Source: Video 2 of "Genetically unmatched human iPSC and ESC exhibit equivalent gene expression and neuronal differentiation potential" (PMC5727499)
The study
The authors compare human induced pluripotent stem cells (iPSCs, made from dermal fibroblasts with non-integrating episomal DNAs) with the H9 human embryonic stem cell (ESC) line, in gene expression and in differentiation into neural progenitors and motor neurons.

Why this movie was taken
It is part of a neuromuscular junction function assay. C2C12 mouse cells were seeded in 96-well plates and switched to low serum (2% FBS) for 3-4 days to form myotubes; human motor neurons were then seeded on top in motor neuron maintenance medium. The co-culture was observed after 4 days. Two videos exist, one with ESC-derived and one with iPSC-derived neurons; from the listed order this is probably the iPSC one, but the file itself is not labelled. Single field, transmitted light, Leica DMi8 microscope; no fluorescent marker, and no label says which cells are myotubes or neurons. 253 frames; frame interval, duration and scale are not given.

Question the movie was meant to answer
How do the myotubes behave in co-culture with the motor neurons: is there any activity, and if so where and with what timing?

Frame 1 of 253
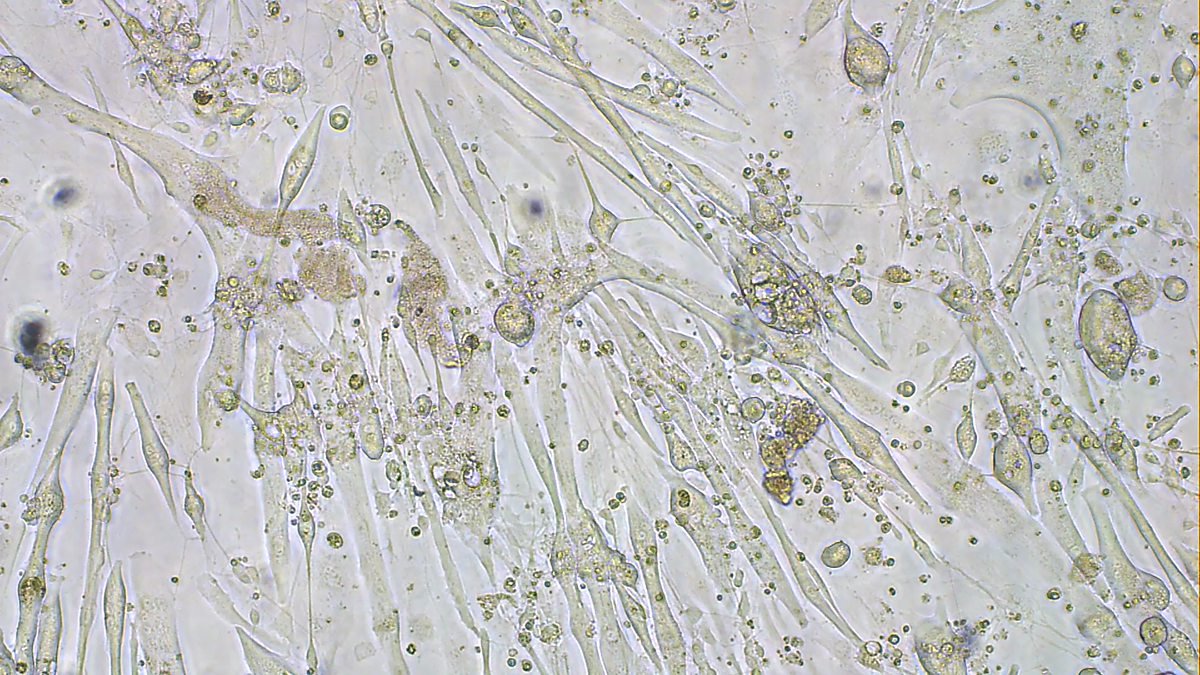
C2C12 myoblasts deprived of serum leave the cell cycle, align and fuse into multinucleated myotubes, and here many have done so: long, smooth-edged tubes lie roughly parallel, some broad and branched where several appear to join, among slimmer spindle cells that are probably unfused myoblasts. Human motor neurons were seeded on top. Without a label I can only guess at them, but the hair-thin, straight processes that span bare substrate between cells are good candidates for neurites, and some of the small rounded or clustered cells may be their somata. Granular clumps and scattered round bodies suggest that part of the culture has died, common after replating neurons and during myotube differentiation.

At a working neuromuscular junction, a motor axon releases acetylcholine, nicotinic receptors depolarise the muscle membrane, calcium leaves the sarcoplasmic reticulum, and actomyosin shortens the cell. The movie asks whether any myotube twitches, where, and in what rhythm. Contraction alone would not prove innervation, because C2C12 myotubes can also twitch spontaneously; that would need a receptor blocker or a neuron-free control.

For now, the myotubes look attached and extended, none obviously balled up in contracture, but one still frame cannot show whether any is active.

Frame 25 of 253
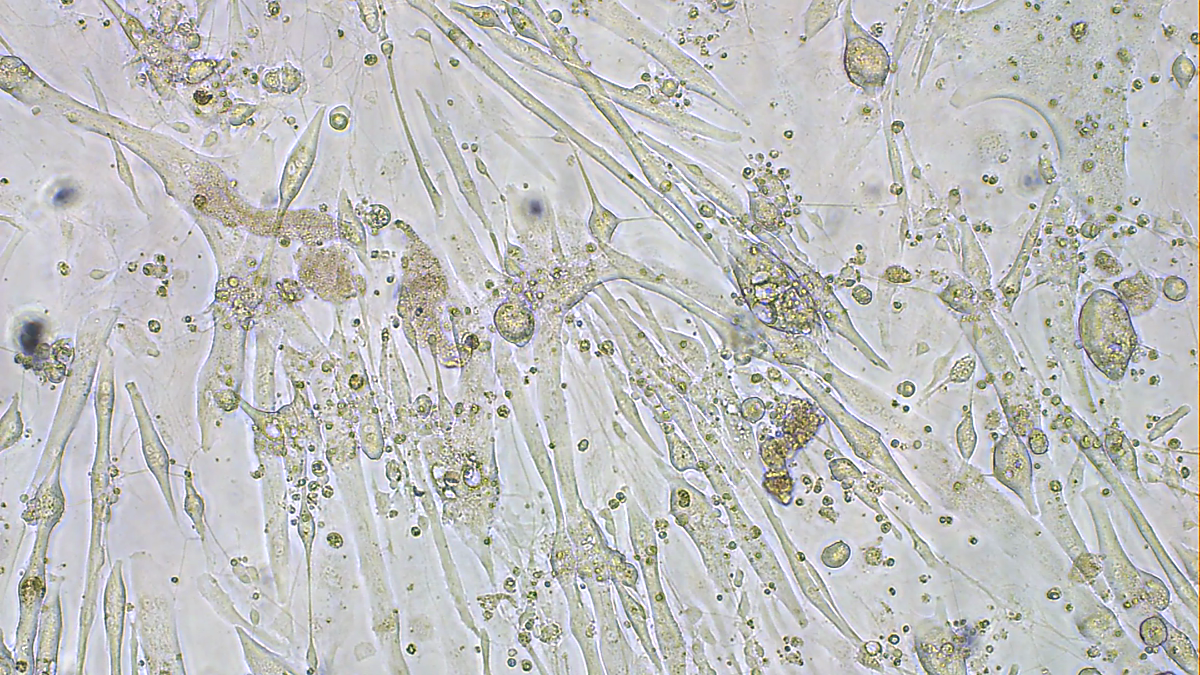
Three separate muscle cells twitch in this first stretch, each on its own. The granular tube goes first, around frames 2-4: its far arm and its near end both draw in toward the cell cluster on its curved edge, then slide back within about five frames. Near frame 24 the long straight tube running past the central hub shortens slightly, drawing with it the spindle cell attached to the hub. At frames 24-25 a slim tube with a swollen middle, beyond the granular tube, contracts from both ends, its swelling moving toward its lower end while that end moves up to meet it.

Each movement is only a few per cent of a cell's width, but the two ends converge and the neighbours stay still, which is what actomyosin shortening does and stage drift cannot. These tubes therefore already have contractile filaments and enough calcium release to use them. The rounded cell and curved edge of the central branched tube are still at rest. Acetylcholine from a motor neuron could trigger each twitch, and so could spontaneous depolarisation of the muscle: C2C12 myotubes grown alone have been seen to twitch every 7 s or so (PMC12108711), although another laboratory saw no spontaneous contraction even with human motor neurons present (PMC8282350).

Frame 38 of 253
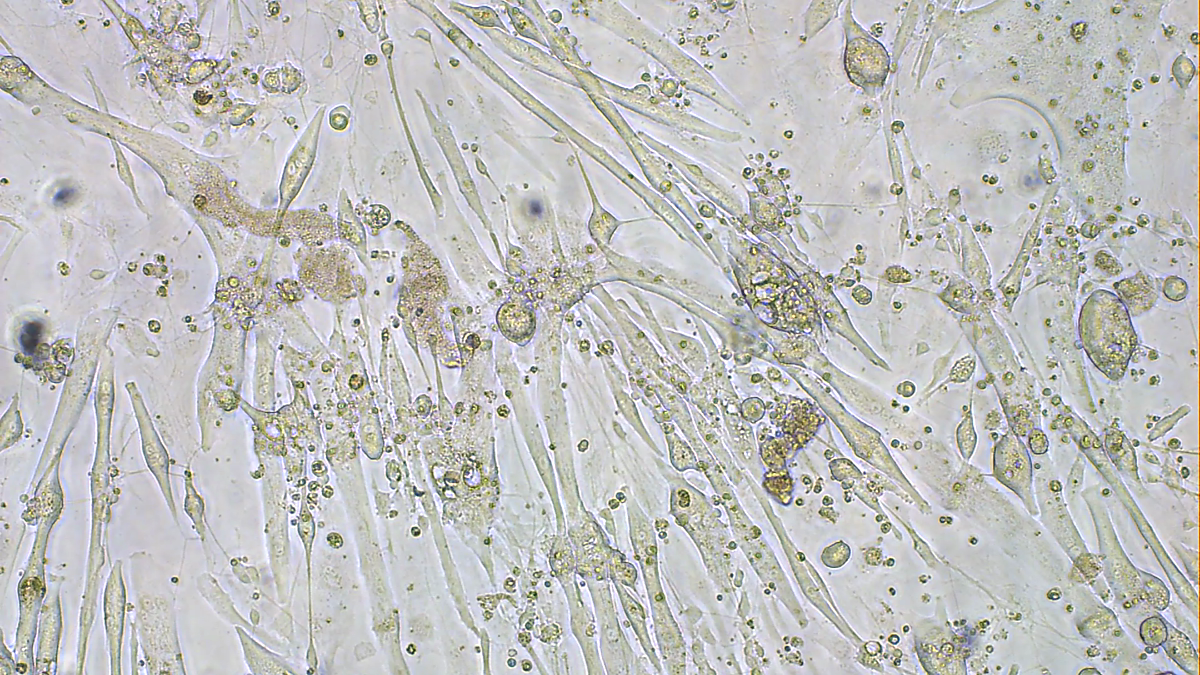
The central branched tube contracts for the first time, and it does so along a great length. Between frames 36 and 38 its rounded cell moves inward by about a twentieth of its diameter, while the curved edge and the spindle cell on the opposite side move the other way, so the hub closes on its own centre. Within the same frame the vacuolated clump on its descending branch also closes on itself, and the distant stretch of tube beyond the granular cluster moves too. Near-simultaneous shortening at sites so far apart suggests one excitation running through a shared or coupled membrane, as an action potential does in a syncytium. The branch between the hub and the granular cluster is probably stretched, because the cluster is drawn away from the hub.

That granular cluster had its own twitch a little earlier, at frames 32-34, its upper part and tapered tail drawing together and relaxing just before the hub fired. It may have helped to trigger the hub, or shared an input with it; one pairing cannot show that. The granular tube also twitched again, near frame 32, and the slim tube relaxed from its contraction. The dark aggregate stays put.

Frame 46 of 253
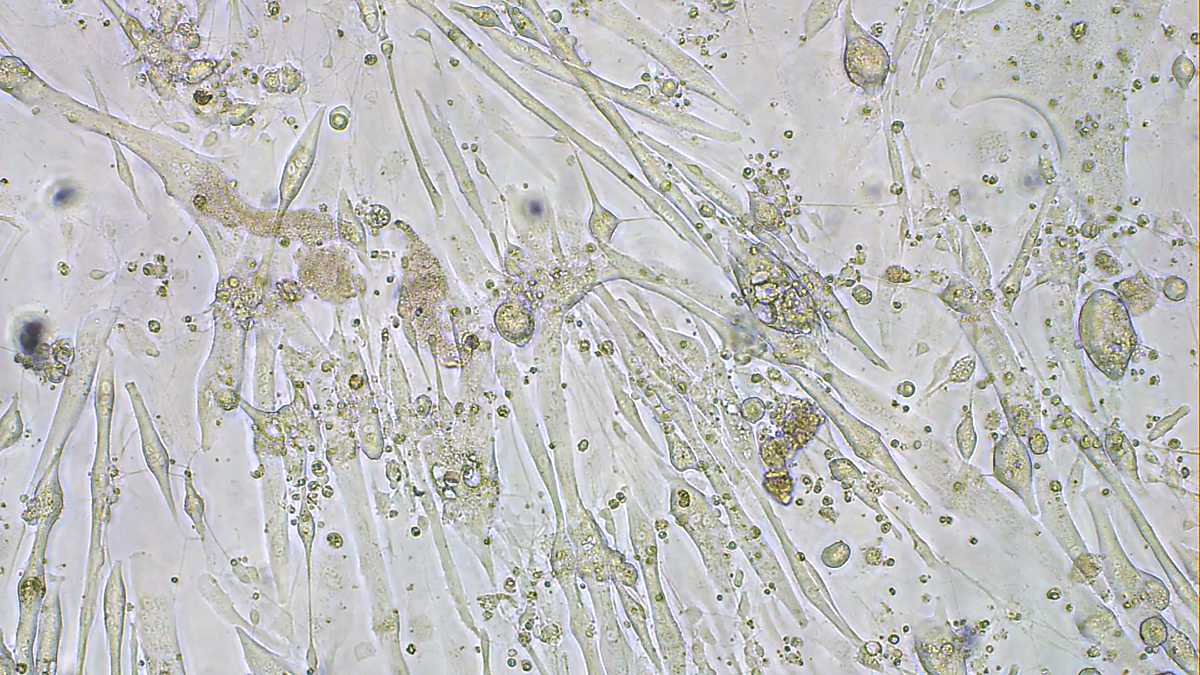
The central branched tube relaxes. Its rounded cell, curved edge and attached spindle cell slide outward from the hub's centre, half recovered by frames 40-41 and nearly at rest by frame 45, and the clump on the descending branch opens again over the same frames, slightly later. The pull took two or three frames and the recovery several more, the usual asymmetry of a muscle twitch: in muscle generally, release of calcium is fast, while SERCA pumps take longer to return it to the sarcoplasmic reticulum, and elastic recoil of the stretched cell and its attachments then restores its length.

Full return to the starting shape marks this as a true twitch rather than migration, detachment or contracture. The granular tube begins its next contraction just as the interval ends, near frame 46, while the hub is at rest, so the two are not driven in step. Neither event says whether a motor neuron or the muscle's own excitability set it off.

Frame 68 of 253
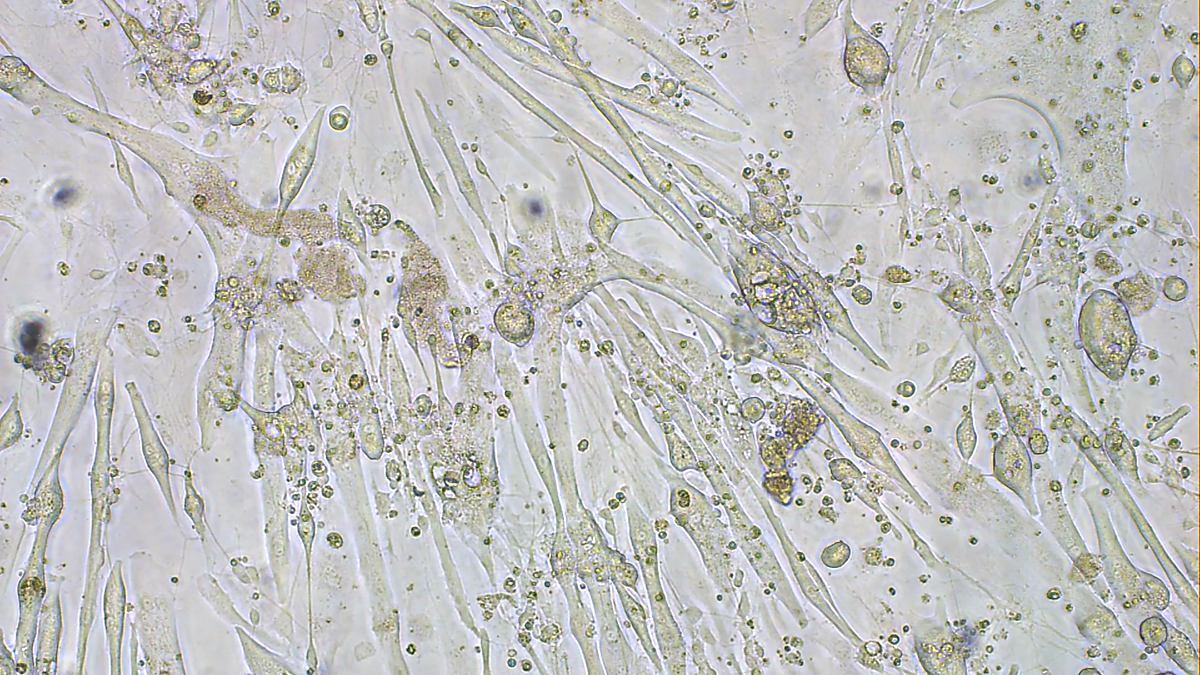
The smaller rhythmic tubes keep twitching while the central branched tube rests. The granular tube completes its third contraction at frames 47-48, only 16 frames after its second, and the long straight tube past the hub shortens at about the same moment, as far after its previous twitch as 24 frames. The slim tube with the swollen middle contracts again at frames 54-56, 30 frames after its first. Each shortens by about the same amount as before and returns to the same place.

Such all-or-none, repeatable twitches suggest that every tube fires full action potentials at its own pace, not graded contractures. Because the granular and slim tubes lie near each other but fire at different times, no wave passes between them and no single burst drives them both. The near coincidence of the granular and long tubes could be chance. The hub's rounded cell and the fine, straight process by the granular cluster, possibly a neurite, stay in place: the hub is quiet, and no neighbour pulls on that process.

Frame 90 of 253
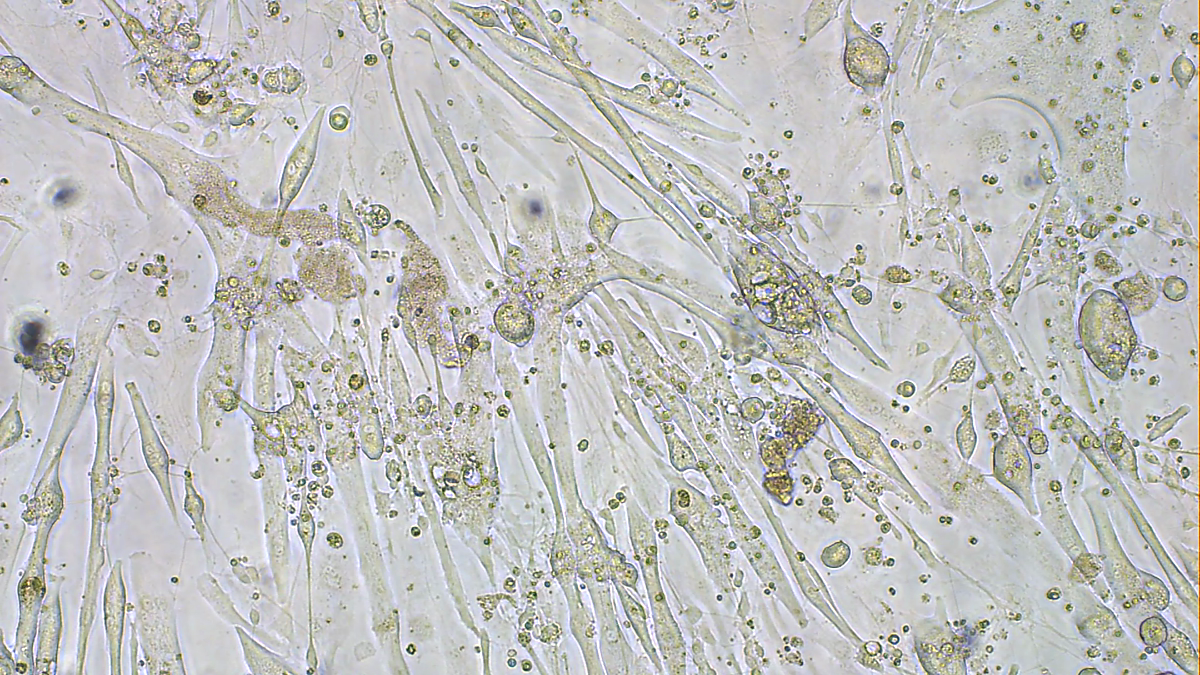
The same three tubes fire again, and their separate rhythms become clear. The granular tube contracts at frames 71-72, again drawing its two arms toward the cell cluster on its curved edge; the long straight tube past the hub follows near frame 75; and the slim tube with the swollen middle contracts at frames 84-86. The slim tube has now kept a spacing of 30 frames twice, and the long tube 24-27 frames, whereas the granular tube has varied from 16 to 28.

Pacing this steady in one cell fits a slow depolarisation that repeatedly reaches threshold in the muscle membrane, but a regularly firing motor neuron would look the same. Tubes sharing one neuron should tend to twitch together, and these do not, so each probably has its own pacemaker or its own input. The central branched tube shows no contraction of its own and moves only where the spindle cell on it is tugged by the long tube. The fine process linking two spindle cells across bare substrate, possibly a neurite, keeps its course.

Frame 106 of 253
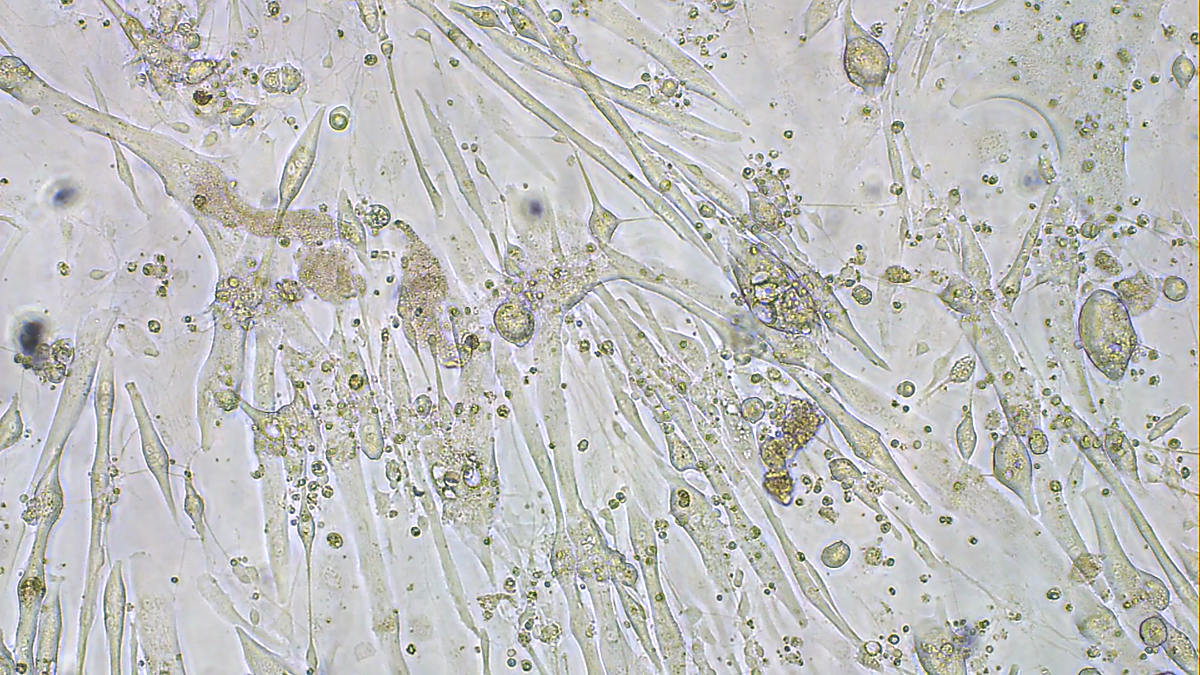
A further muscle cell joins in: one of the long tubes that cross beyond the hub makes a slow, large contraction. From frame 95 its lower length is pulled along its axis away from the hub, toward the crossing, by more than the hub moved in its twitch; it stays shortened until about frame 99 and relaxes over the next ten. The other twitches peak in two or three frames and are half gone two frames later, so this one lasts clearly longer. It could be a brief burst of action potentials fusing into a partial tetanus, or slower calcium removal in this cell.

The long straight tube lying beside it twitches briefly near frame 101, and the granular tube at frames 103-104, at spacings of about 26 and 32 frames from their last contractions. Neighbouring tubes can therefore contract with quite different time courses, which again argues against one shared drive. The central branched tube stays relaxed. The fine process beside the granular cluster remains straight and unmoved, so whatever it attaches to is not being pulled.

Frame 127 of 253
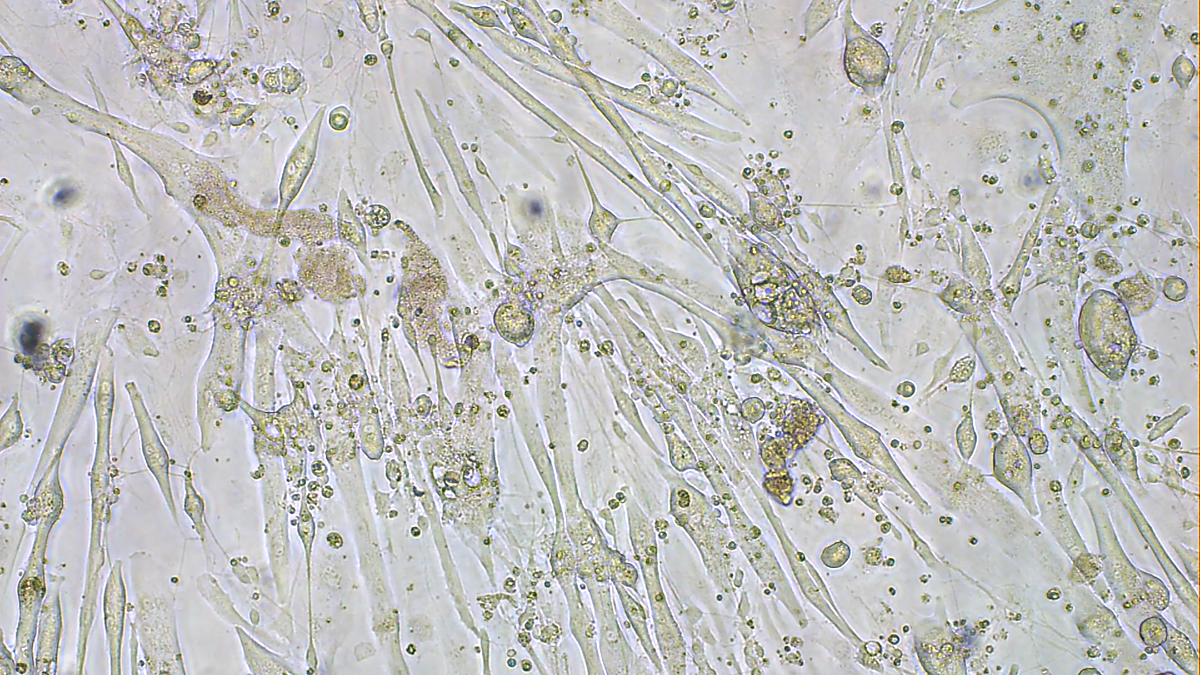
The field is quieter, and only the two steady tubes fire. The slim tube with the swollen middle contracts at frames 121-123, 37 frames after its last twitch and so a little late, and the long straight tube past the hub shortens near frame 124, close to its usual spacing. Both return to their former length. The crossing tube that held its contraction finishes relaxing and does not fire again. The central branched tube has now rested for more than 80 frames.

The wandering interval of the slim tube shows that its rhythm is not clock-like, as would be expected if the membrane drifts to threshold with some noise or if a neuron's firing wavers. The spindle cells beside it and the fine processes that cross between them, possibly neurites, keep their course; such thin cells probably include unfused myoblasts, which lack aligned sarcomeres, so their stillness says little about nerve input.

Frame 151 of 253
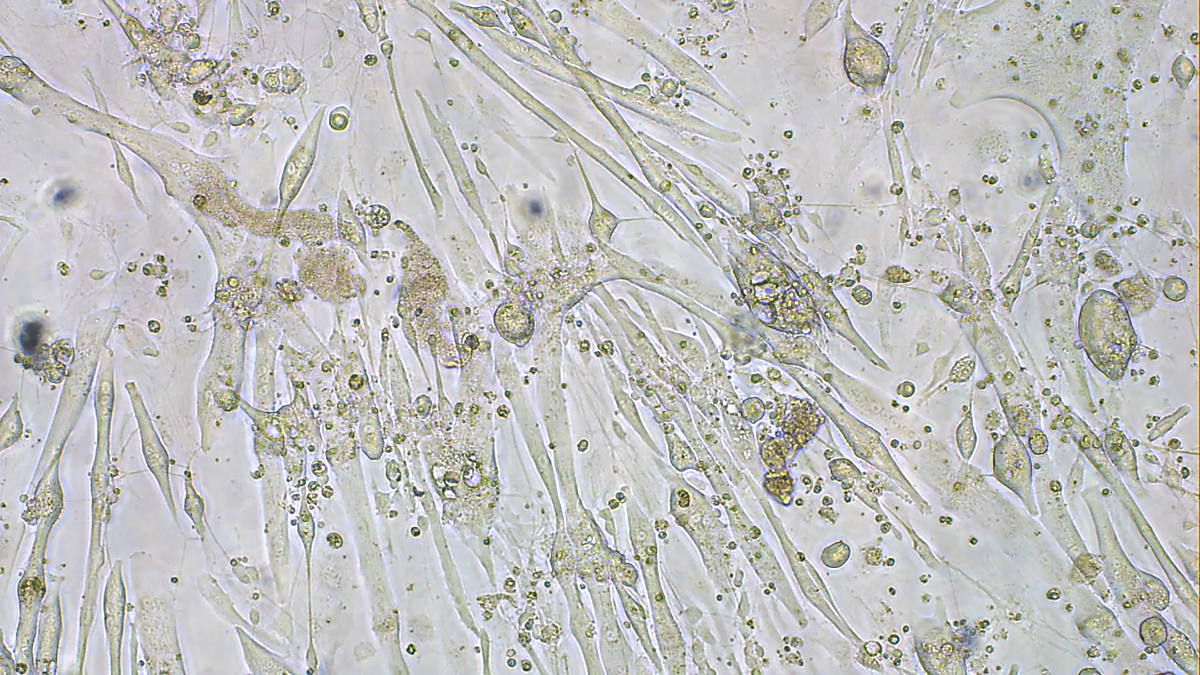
The central branched tube contracts again, reproducing its first twitch. From frame 130 the rounded cell and the opposite curved edge close on the hub's centre, by the same distance as before, and the vacuolated clump on the descending branch and the distant tube beyond the granular cluster move in the same frame. All are largely relaxed by about frame 136. The repeat at the same sites, size and time course makes this an all-or-none response of one coupled muscle unit, 93 frames after the first.

The granular cluster twitches with it, starting at frame 129, about a frame ahead; it led the first hub contraction by about four. A repeated lead suggests that the two are coupled, perhaps electrically, by tension or through a shared axon, although two pairings are few. The granular tube contracts at frames 137-138 and the long straight tube near frame 151, each on its own schedule. Most slim tubes fanning between the descending branch and the dark aggregate show no twitch of their own; those nearest the hub are only dragged, so the excitation does not reach every cell touching it.

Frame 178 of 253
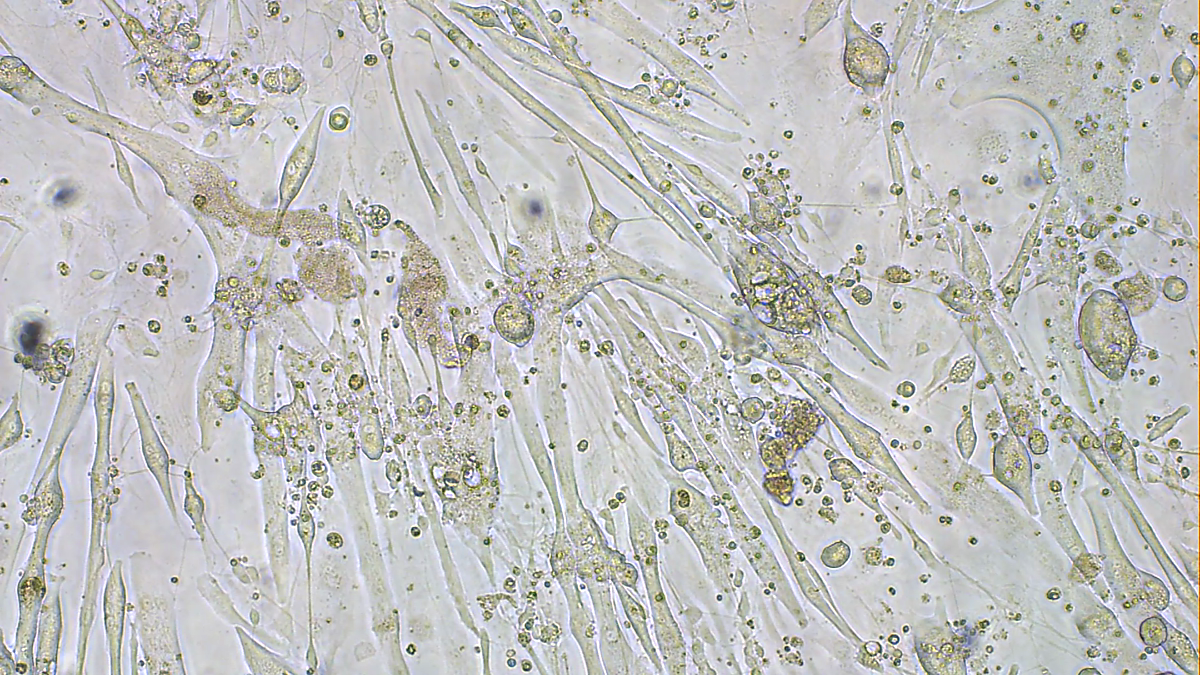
The independent rhythms continue while the central branched tube rests. The slim tube with the swollen middle contracts at frames 154-155, the granular tube at frames 159-161, and the long straight tube near frame 174. Each repeats its own earlier movement: the granular tube again gathers its arms toward the cluster on its curved edge, and the arched margin of the cell below it is tugged slightly each time it does so.

That arched margin hangs between adhesions and so passively reports the tension around it; it dips only when the granular tube shortens. The slim tubes and spindle cells across the bare substrate do not respond, and neither do the fine processes linking them, so force is passed on only where cells are physically joined. The unchanged size of the twitches gives no sign of fatigue or of a growing contracture. Whether any neuron sets the timing remains open.

